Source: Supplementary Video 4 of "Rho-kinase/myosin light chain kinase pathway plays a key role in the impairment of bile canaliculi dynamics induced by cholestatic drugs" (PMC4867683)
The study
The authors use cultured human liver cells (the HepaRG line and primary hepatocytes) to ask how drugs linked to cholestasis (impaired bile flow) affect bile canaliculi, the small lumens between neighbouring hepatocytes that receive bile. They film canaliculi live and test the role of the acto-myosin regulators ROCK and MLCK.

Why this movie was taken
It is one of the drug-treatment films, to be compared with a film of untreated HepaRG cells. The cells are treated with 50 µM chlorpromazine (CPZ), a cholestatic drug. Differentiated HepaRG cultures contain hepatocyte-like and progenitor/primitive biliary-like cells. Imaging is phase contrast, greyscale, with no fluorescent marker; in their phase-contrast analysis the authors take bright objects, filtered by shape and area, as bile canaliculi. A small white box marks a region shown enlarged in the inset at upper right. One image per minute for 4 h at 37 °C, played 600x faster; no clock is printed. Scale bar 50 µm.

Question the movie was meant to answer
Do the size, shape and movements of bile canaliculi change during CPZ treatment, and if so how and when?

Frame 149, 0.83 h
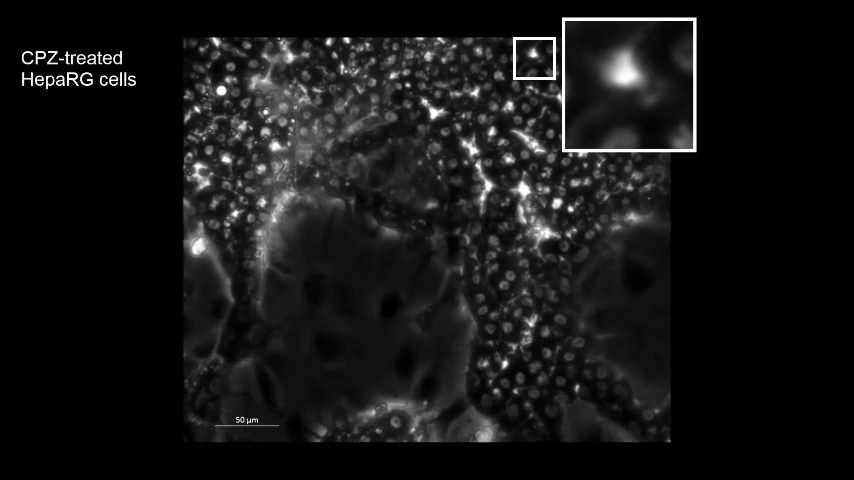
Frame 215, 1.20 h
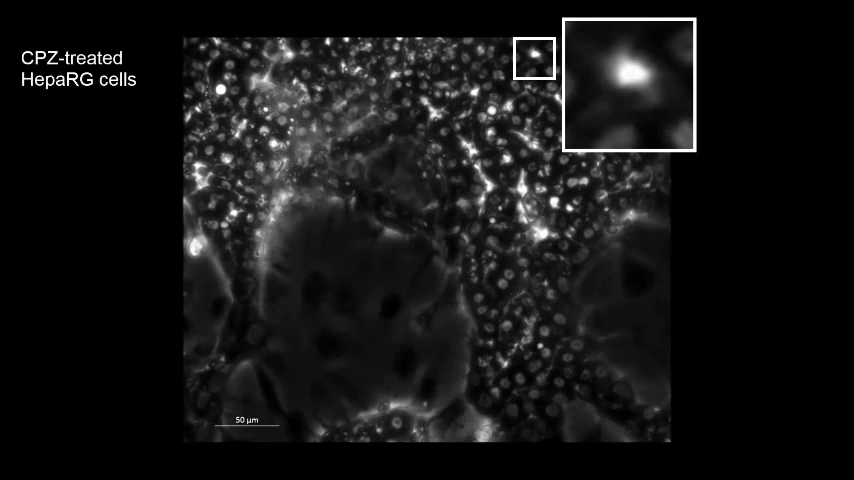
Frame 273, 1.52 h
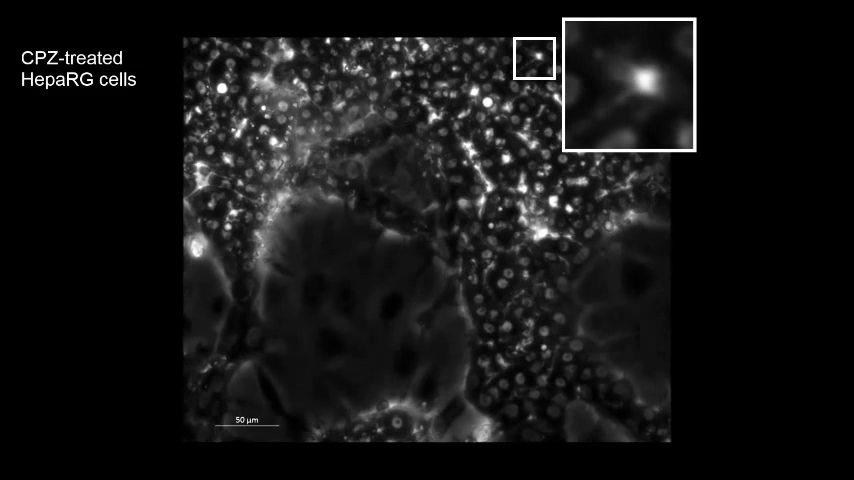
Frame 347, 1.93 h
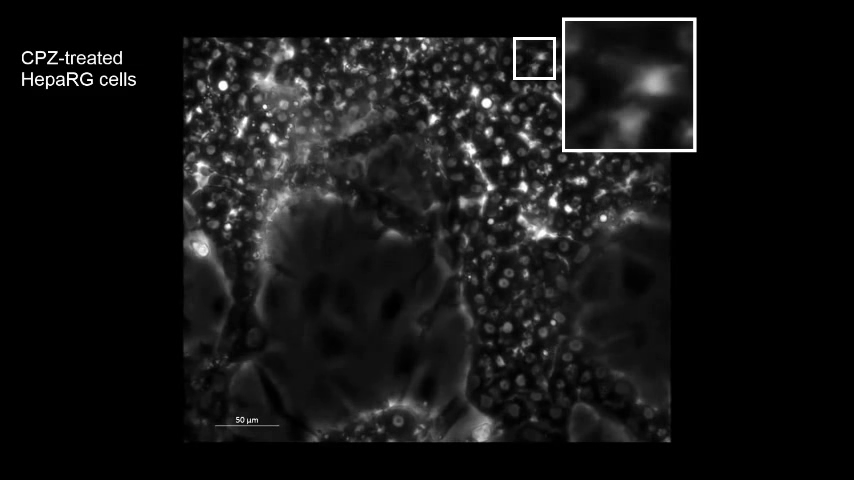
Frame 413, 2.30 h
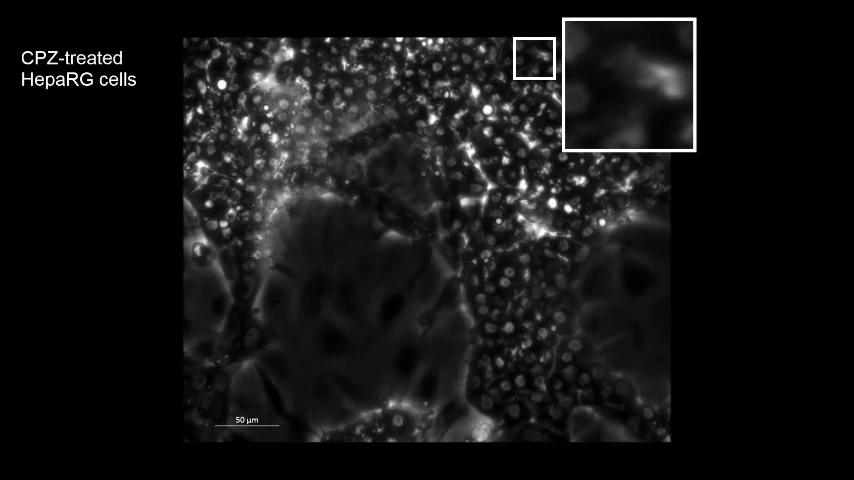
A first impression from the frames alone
The flat, probably biliary-like cells gain dark ridge-like bands during chlorpromazine. Seen: at the start the central island is smooth with a few dark spots. From about 0.8-1.2 h dark elongated patches appear, and by 2.3-4.0 h they form a spoke-like or lens-like pattern across the island. My earlier comparison found relative texture rising by about a fifth here, but not in the untreated film. Established: in phase contrast, darker regions usually mean thicker or denser material. Inference: the drug may act beyond hepatocyte canaliculi, making flat cells contract, thicken around their nuclei or retract from each other. If these cells pull on the colonies, part of the canalicular narrowing could come from outside the hepatocytes. A focus offset, slow halo change or drug vacuolation could also contribute.

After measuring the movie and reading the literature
Some flat liver-culture cells elongate during chlorpromazine
In one field filmed with chlorpromazine, dark spots in one island of flat, probably bile-duct-like cells lengthened over four hours (strongly in 1 of the 3 spots that could be measured, modestly in 2), although what appear to be the same spots had kept their shape in the untreated film.

What cannot be tested here comes first. There is one chlorpromazine film, no vehicle-only control, no focus series and no marker in the flat cells. The flat cells are called biliary-like from appearance and culture composition only.

The untreated film shows the same field as the chlorpromazine film. The same dark spots and borders are recognisable, and resemblance to early chlorpromazine frames climbs through the untreated film to 0.90 at its end. The likely sequence is four hours untreated, then four hours with drug, on the same cells.

Four dark spots in the central island were chosen and three could be followed. All three end longer than they were untreated: one strongly (aspect 1.2 to 2.5 at a strict threshold, about 4 when a neighbouring band merges), two modestly, one of these unsteadily. Over the untreated hours the strong one stays at 1.1-1.2. The island's pattern keeps 0.88 self-correlation untreated and 0.61 with drug. Its dark-ridge index falls 8% untreated and rises 52% with drug. The change is visible by about one hour.

Several measurements go against a wide claim. The reported one-fifth texture rise follows a drop between the films and never regains the untreated level. Of five flat regions only the central one is clear; the right is weak, two do not separate from the untreated film, and the left goes the other way. The ridge index also rises in three of five fasudil regions, although by eye those cells gain rounded outlines and not spindle bands. Chlorpromazine specificity is therefore unproven. Digital blurring or sharpening hardly alters the aspect ratio, but true defocus was not tested.

The best account is that some flat cells in this island change shape during the drug film. Drug action is more likely than handling, but this is inference. Contraction is untested: culture-wide ROCK activity and myosin phosphorylation are raised, without saying in which cells. Pulling on canaliculi is not supported: island area changes by 1.4% while three of four hepatocyte regions shrink 4-6%, values that vary with the box chosen. Passive stretch is small and wrongly oriented, but near the noise of the local fit.

I found no mention in the passages, supplement and figures examined, including Figure 6; Figures 2, 4 and 7 were not opened. The nearest opened paper shows chlorpromazine disrupting junctions and barrier in cholangiocyte-like cells (PMC10935784); what remains new is an hours-scale live shape change in one field. A decisive test: flat-cell-only cultures with vehicle, chlorpromazine, and chlorpromazine plus fasudil, with actin and phospho-myosin staining and a focus series.

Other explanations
(1) Focus or illumination change: a contrast step between films is present. Hepatocyte fine detail drifts only from 0.106 to 0.099, and blur moves the ridge index but not aspect ratio. True phase-contrast defocus is untested. About 0.15 as main cause.
(2) Medium change, handling or the extra 4 h of imaging: no vehicle control; some change in fasudil flat cells too. About 0.2.
(3) Passive stretch by shrinking hepatocyte colonies: local fitted strain near spot A is about 4% along about 174 deg, while the band lies near 53 deg, so too small and wrongly oriented. But the same local fit gives an apparent 4% area loss in the untreated film, so 4% is near the noise of the local fit. About 0.1 as main cause.
(4) CPZ effect without ROCK (early toxicity, membrane or calmodulin action): not excluded; about as likely as contraction. MTT at 50 uM, 4 h is about 100% for the mixed culture (Fig. 3A).
(5) Vacuolation: no vesicles visible in the bands; about 0.05.

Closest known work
Nearest opened: PMC10935784 (keyword passages). CPZ on human cholangiocyte-like organoid cells lowers ZO-1 and E-cadherin, causes barrier leak, and changes morphology to disintegration at 24-72 h. Same: CPZ acts directly on biliary-type epithelium. Left as new: an hours-scale live shape change in flat cells of one HepaRG co-culture field. No ROCK or contraction result in the passages returned.
PMC4867683 (source, opened): same culture, drug and dose, ROCK/pMLC2 raised; canaliculi only.
PMC8272035 (keyword passages): entacapone, HepaRG canaliculi and junctions; no CPZ flat-cell result in the passages found.
PMC4743477: not opened, search opening only.
Nine searches returned no report of CPZ reshaping HepaRG flat cells; the search covers titles and abstracts of open papers only.

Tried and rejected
Band-pass texture as the measure: it steps down between films and CPZ only part-recovers it. Ridge index as a CPZ-specific measure: it also rises in 3 of 5 fasudil regions, partly confounded by blocky first frames. 'All flat islands gain bands': 1 of 5 clear, left island falls. Threshold-based island area: noisy, replaced by flow. 'Flat islands shrink and pull': island area +1.4%. Flow caveats: the right-top colony box in a check overlaps the inset corner; a box clear of the CPZ inset gave -10%, and the top-left colony -1.8% versus -5.4%, so colony shrinkage is approximate. A synthetic contraction was recovered at about -5.4% per axis. Spot D not trackable. One montage script failed.

